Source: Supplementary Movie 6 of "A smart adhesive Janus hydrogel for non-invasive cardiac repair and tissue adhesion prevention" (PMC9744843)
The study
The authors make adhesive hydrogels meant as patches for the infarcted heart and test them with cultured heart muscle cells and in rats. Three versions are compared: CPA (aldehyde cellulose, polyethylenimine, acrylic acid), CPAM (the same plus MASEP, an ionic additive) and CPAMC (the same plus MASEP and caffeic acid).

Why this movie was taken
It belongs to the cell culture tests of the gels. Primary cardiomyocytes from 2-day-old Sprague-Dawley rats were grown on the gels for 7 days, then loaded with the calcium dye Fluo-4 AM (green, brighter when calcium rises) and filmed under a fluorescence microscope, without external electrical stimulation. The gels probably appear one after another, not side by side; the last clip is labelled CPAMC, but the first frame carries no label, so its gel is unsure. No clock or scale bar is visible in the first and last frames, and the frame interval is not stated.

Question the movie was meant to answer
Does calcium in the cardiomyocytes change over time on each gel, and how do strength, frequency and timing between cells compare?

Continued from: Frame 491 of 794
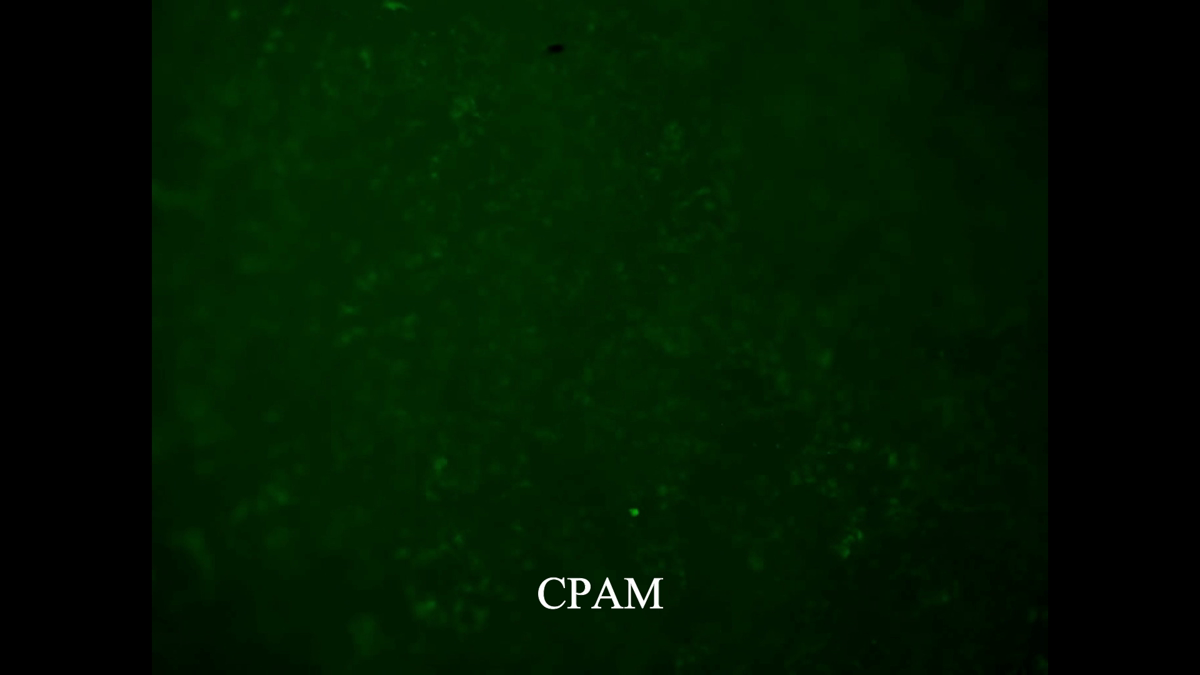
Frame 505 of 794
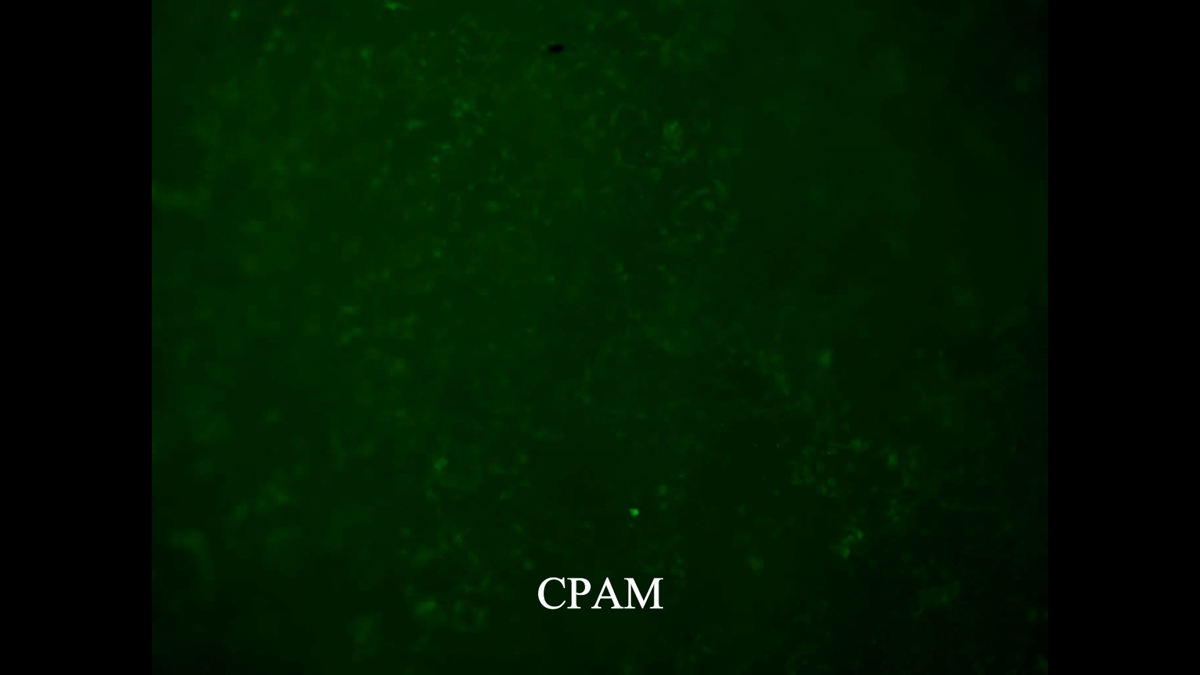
The cardiomyocytes on CPAM fire a seventh shared calcium transient, strongest in the upper and central field, and have cleared much of it by the end. The layer returns to one common beat after the scattered activity before it. Cells brighten within two frames, stay raised for a few more, then fade over roughly the next nine. This densely sampled beat supports fast ryanodine-receptor release after calcium entry, with slower removal by SERCA and the sodium-calcium exchanger. Upper and central cells rise together at this sampling, so no conduction direction can be read.

The lower right cells rise less because many were still holding calcium from the previous activity. The small left-of-centre group, already raised, hardly changes through the beat, so it does not fire with its neighbours.

This upstroke follows the sixth by about 40 frames, close to most earlier intervals. A pacemaker of roughly this period, with some beats that spread only partly, therefore seems plausible. The compact body stays steady.

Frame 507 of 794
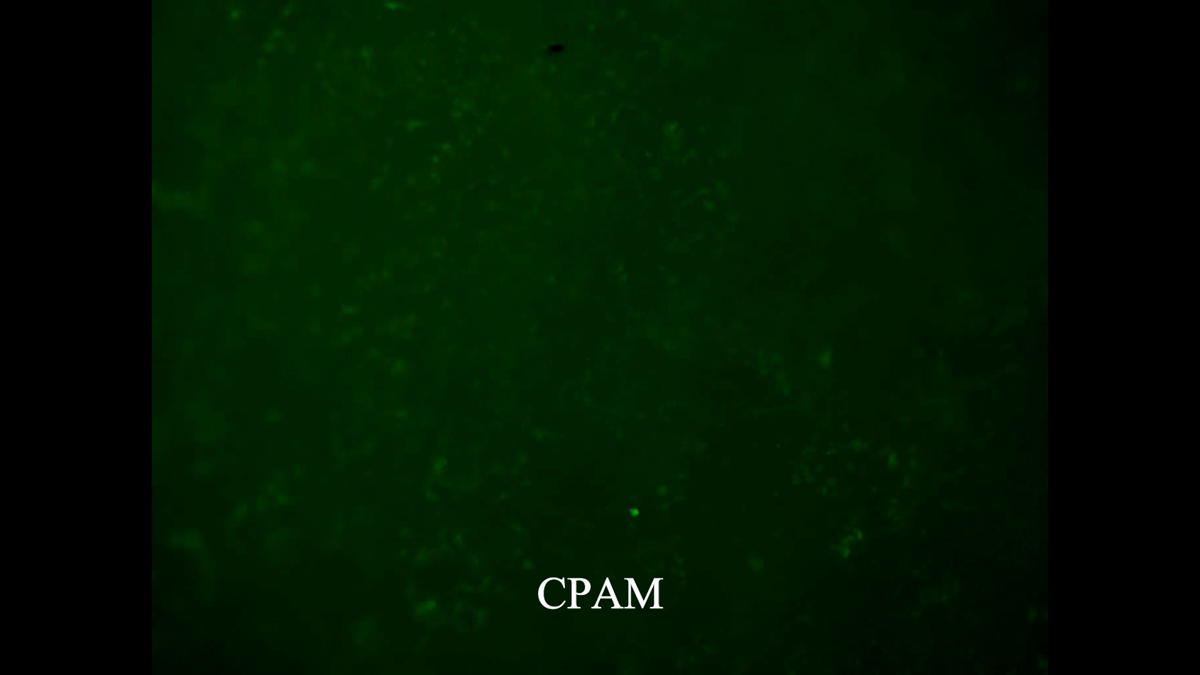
The cardiomyocytes on CPAM are still clearing the seventh transient, and no new beat begins. Over these two frames, cells in the upper and central field dim further and many of the fainter ones merge into the haze, while a few brighter upper cells keep a visible signal. The loss fits continuing removal of calcium by SERCA and the sodium-calcium exchanger.

The clearance is uneven. Central, upper-middle and lower right cells lose about as much as one another, whereas the small left-of-centre group, the lower left and the blurred cells toward the left edge hold their signal better. This fits the small group's repeated lag, though two frames cannot separate late activation from slow removal. The compact body is unchanged, so the dimming probably reflects calcium rather than illumination, although the step is close to the limit of what this faint signal can show.

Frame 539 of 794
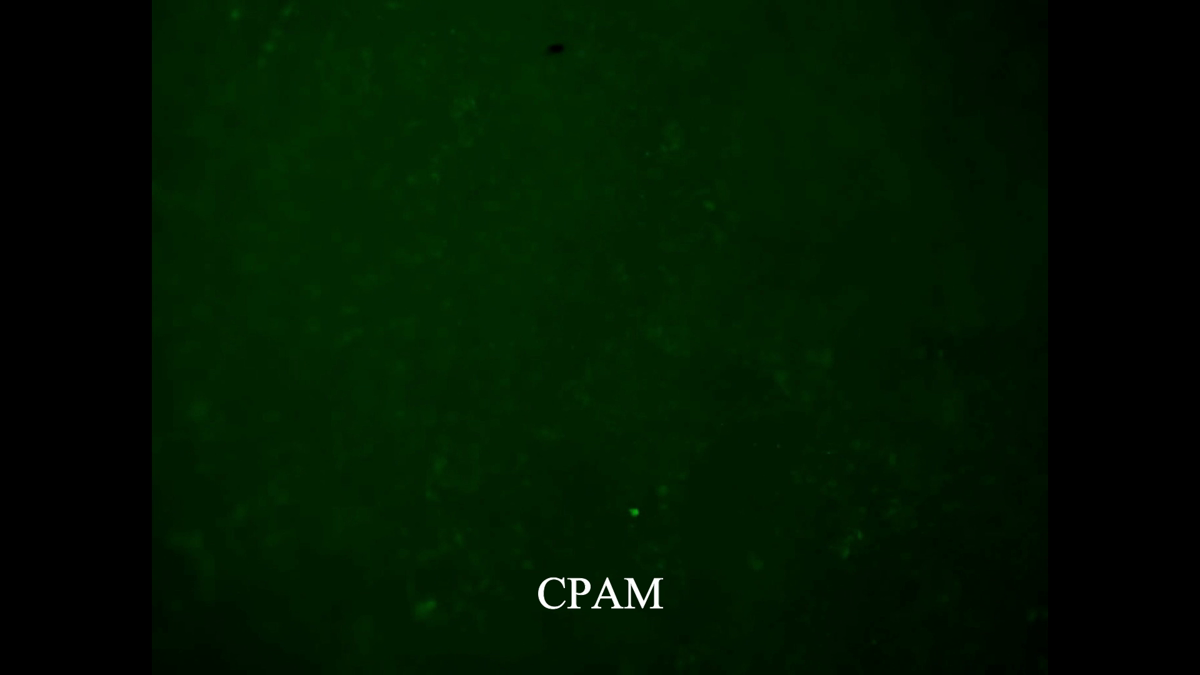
The cardiomyocytes on CPAM finish clearing the seventh transient and then stay near baseline, with no convincing new beat. Most of the fall comes in the first half of the interval. After that the signal levels off, as expected when SERCA and the sodium-calcium exchanger bring calcium close to its resting level. A few central and upper cells look slightly clearer late on, but the change is too small to call a beat.

The blurred cells toward the left edge, which had held their signal, lose it early in this interval, and the small left-of-centre group also fades, to its lowest level in the clip. Their persistence was therefore temporary, so lasting calcium overload is unlikely there. The lower right cells clear on the same course as the rest; a few faint ones remain visible, as they did at rest when the clip began.

The quiet period now reaches about 46 frames since the last upstroke, longer than every earlier interval except the one of about 48 before the sixth response. It could be a long interval or a missed beat. The compact body remains bright, which argues against a large lamp change.

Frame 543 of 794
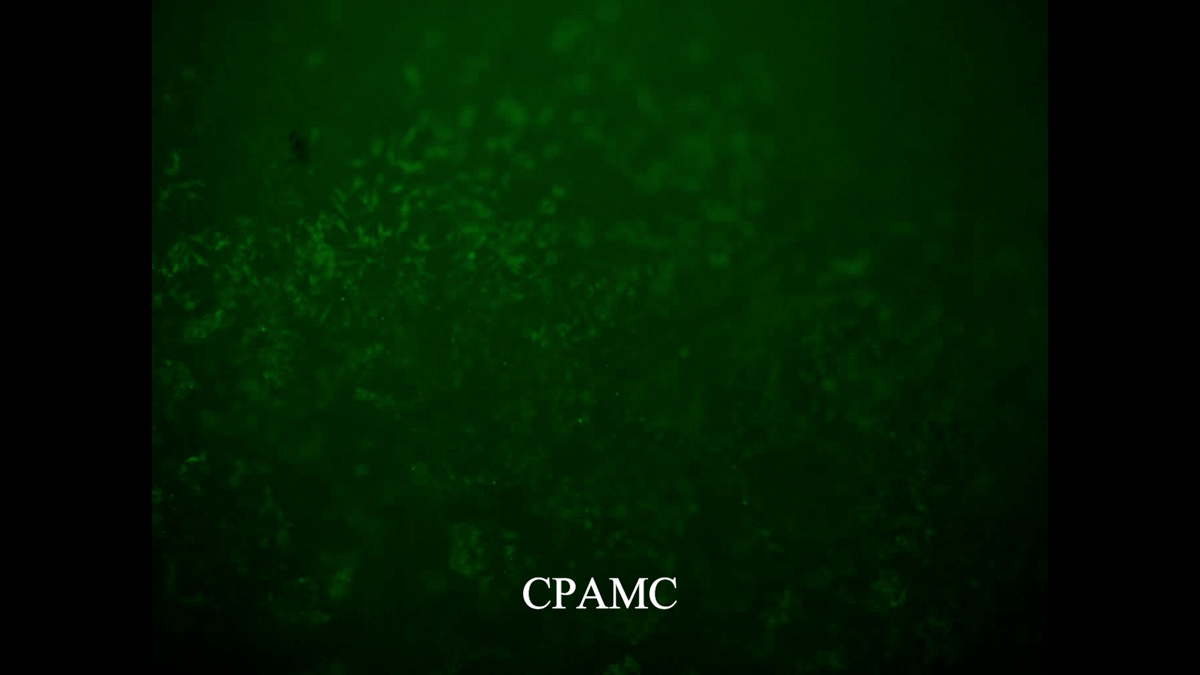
The recording has moved to different cardiomyocytes, now on CPAMC, and they fire a widespread calcium transient almost at once. In the clip's first frame most cells rest near baseline, with only a few small bodies, faint cells toward the left and one blurred group right of centre visible. Three frames later, many cells have brightened, most strongly in a dense band from the left edge to the centre, and more weakly in the lower field and on the right. A rise this quick across so many cells fits excitation spread through gap junctions, with calcium entry triggering ryanodine-receptor release. No conduction direction can be read.

The haze does not brighten with the cells and a small central body changes little, so a lamp change is unlikely, although compression in the first frame may hide faint cells. More cells respond visibly than on CPAM, but density, loading and focus may differ. One upstroke gives no rate, and the cut leaves the CPAM pause unfinished.

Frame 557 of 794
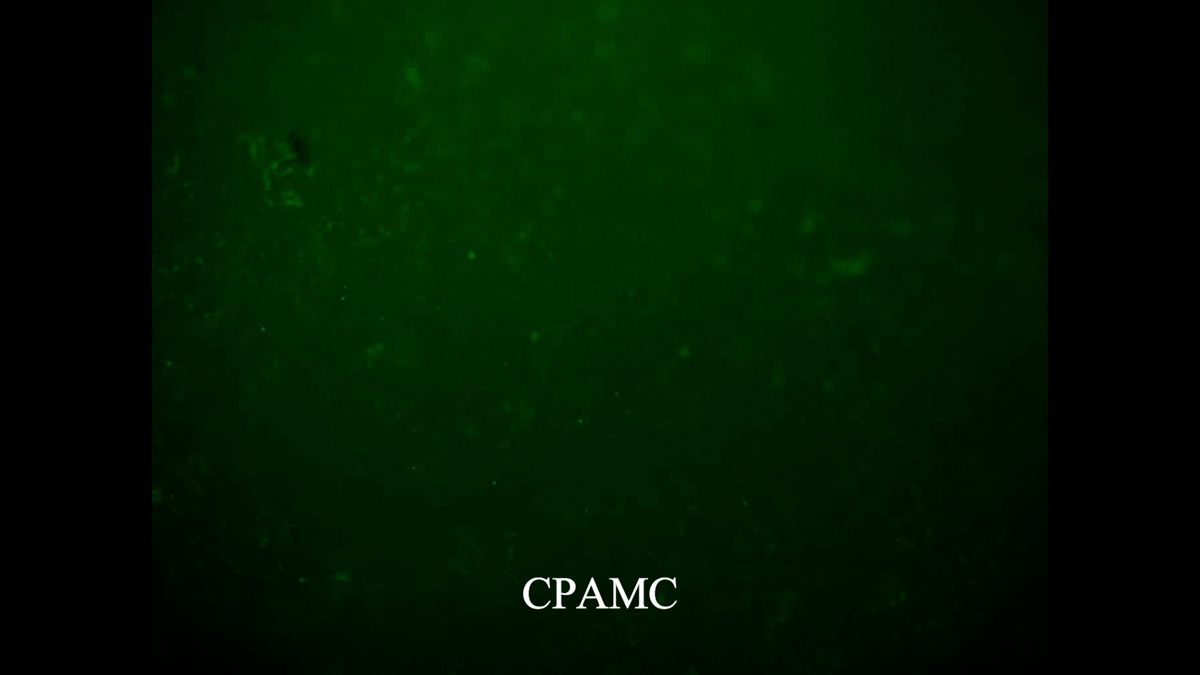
The cardiomyocytes on CPAMC clear their first transient quickly and almost completely. Calcium holds high for about two frames, then falls to near-baseline across most of the field within roughly seven more, as SERCA and the sodium-calcium exchanger would do. The lower field dims first while the dense band from the left edge to the centre is still visible, so the lower cells probably fired slightly earlier or remove calcium faster. The decline looks shorter and more uniform than on CPAM, but that comparison assumes both clips play at the same speed.

A small group beside the dark spot at upper left behaves differently. It is silent while its neighbours are high, brightens as they fade, and stays raised at the end. Late activation across weak gap-junction coupling, or a separate pacemaker, could explain this, so coupling on CPAMC is broad but not complete. The small central body and the blurred group right of centre persist, which argues against lamp dimming. No second population-wide beat has begun.

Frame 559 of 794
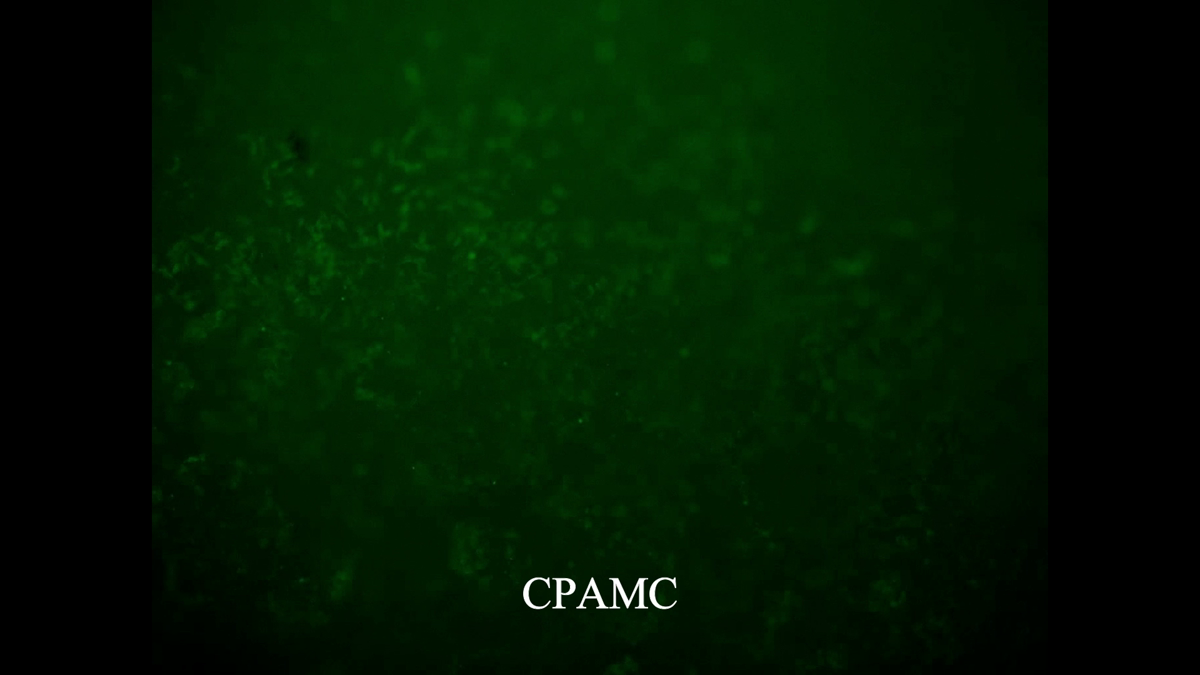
The cardiomyocytes on CPAMC fire a second widespread calcium transient from near-baseline, so their activity repeats without pacing. Within two frames, cells brighten most clearly in the dense band from the left edge to the centre, and more faintly in the lower field and on the right. So broad and quick a rise again fits an action potential passed through gap junctions, with calcium entry triggering ryanodine-receptor release. These regions rise too close together to show where the beat started, but cells along the upper left edge have not yet joined.

The small group beside the dark spot does not fire again. It is still slowly clearing the late transient it began about ten frames earlier, so it skips this beat, probably because it is refractory, weakly coupled or separately paced. The haze and small steady bodies barely change, so a lamp change is unlikely.

The two upstrokes lie about 16 frames apart, less than half the usual CPAM spacing. That suggests faster beating on CPAMC, but only if the clips play at the same speed, and it rests on one interval.

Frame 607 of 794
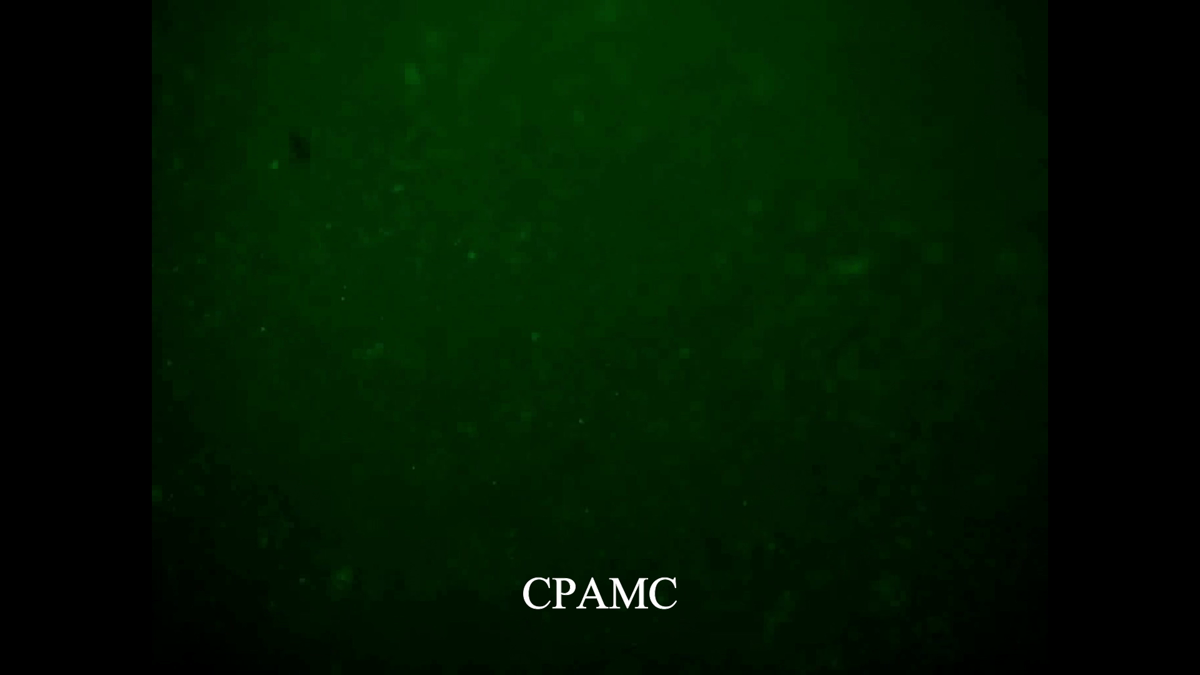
The cardiomyocytes on CPAMC fire a third and a fourth calcium transient in quick succession, then fall silent. Each starts about 12 frames after the one before, shorter than the 16 between the first two, and calcium has not returned to baseline in between. Both look weaker than the first two, as expected if the sarcoplasmic reticulum has less time to refill and ryanodine receptors less time to recover, although heavier compression here also blunts the signal. In the third, band and lower cells rise promptly while right-hand cells and the upper left edge rise late and weakly, so spread through gap junctions was incomplete. In the fourth, all these regions rise together again.

Lower cells again dim before the upper part of the dense band. Calcium then drops to baseline everywhere and stays flat for at least 12 frames, as long as the last two beat intervals. With sampling this dense, that is a real pause or a skipped beat.

Cells beside the dark spot keep fading through both beats without firing again, so they have shown one long transient while the population fired four times. The small central body persists, arguing against lamp dimming.

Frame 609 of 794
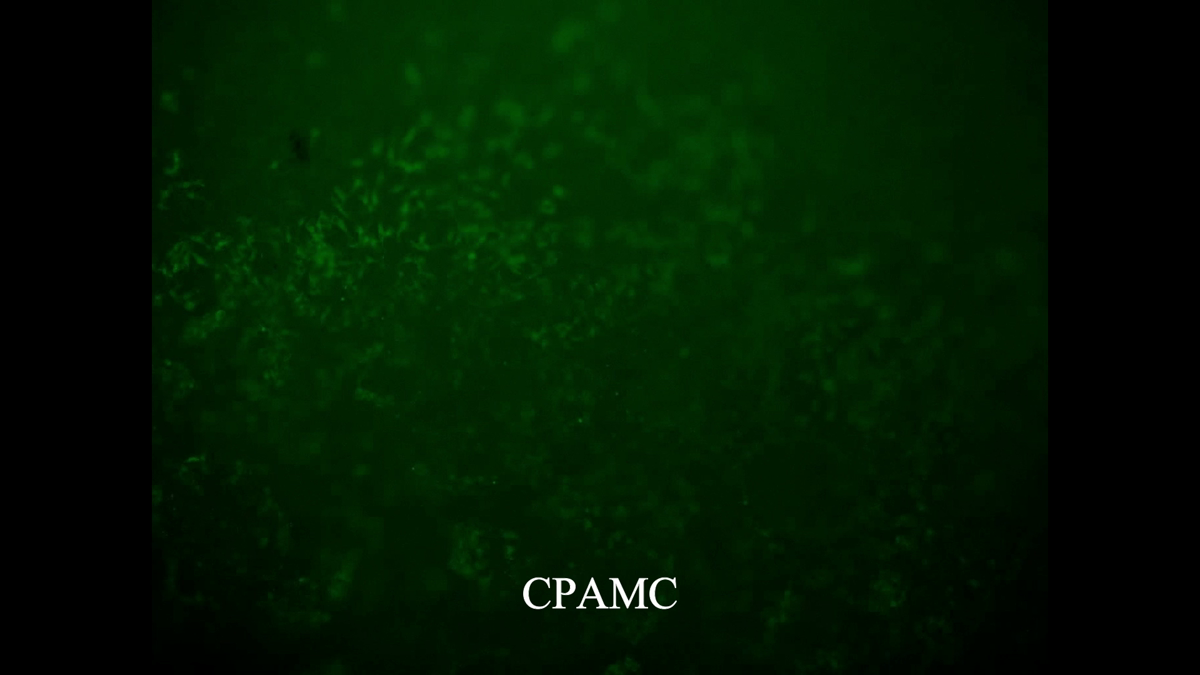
The cardiomyocytes on CPAMC fire a fifth widespread calcium transient from near-baseline, ending the quiet period without pacing. Right-hand cells are already faintly raised at the start, while the dense band and lower field are still dark. Two frames later spindle-shaped cells along the band, the lower field and the blurred upper area are all bright. This order suggests that the beat began on the right and spread through gap junctions into the band, with rapid ryanodine-receptor release. The haze does not brighten with the cells.

This upstroke follows the fourth by about 26 frames, roughly twice the 12 that separated the beats before it. One dropped beat, or a pacemaker that paused, would explain the gap. The signal is as strong as in the first transient, as expected if the pause let the sarcoplasmic reticulum refill.

Beside the dark spot, most cells stay quiet. One small cell there is already bright before the population fires, so it is not simply following its neighbours.

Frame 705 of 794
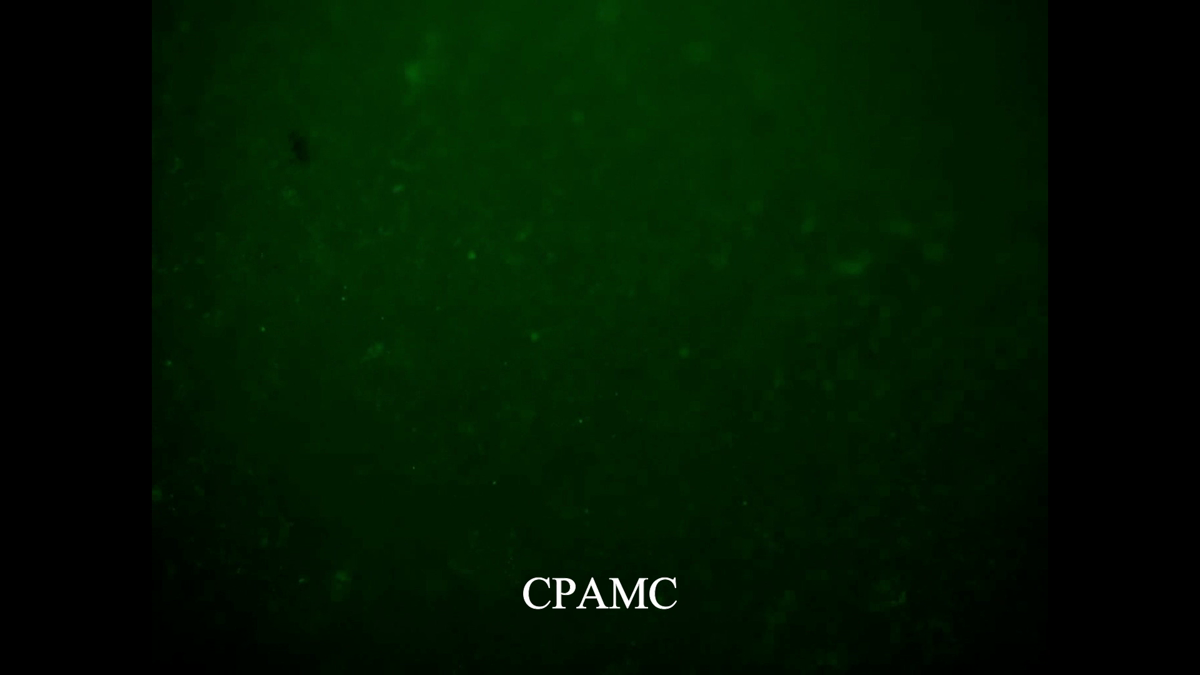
The cardiomyocytes on CPAMC fire five more shared calcium transients, making ten visible upstrokes, then return close to baseline. The intervals are about 16, 16, 16, 14 and 12 frames, followed by a quiet spell of about 10 frames. The earlier run of four beats also shortened from 16 to 12 before its pause. A run of beats that quickens and then stops could reflect a pacemaker that accelerates and pauses, or conduction that drops a beat, as in Wenckebach block. In other neonatal rat monolayers, bursts of faster beats separated by pauses occurred on a soft substrate with lower connexin-43 expression [PMC4452796].

The transients also alternate: the fifth, seventh and ninth are stronger than the sixth, eighth and tenth. This resembles calcium alternans, in which a large release leaves too little calcium or too few recovered ryanodine receptors for the next beat, though compression makes the size uncertain.

Before the seventh, right-hand cells again begin to rise ahead of the band. In most declines lower cells empty while the upper band is still raised. Since both usually rise within the same two frames, faster removal by SERCA and the sodium-calcium exchanger is the likelier reason.

A blurred body above the band brightens partway through, between beats, and stays raised, probably a separately timed cell. The small central body persists, so lamp dimming does not explain the final quiet.

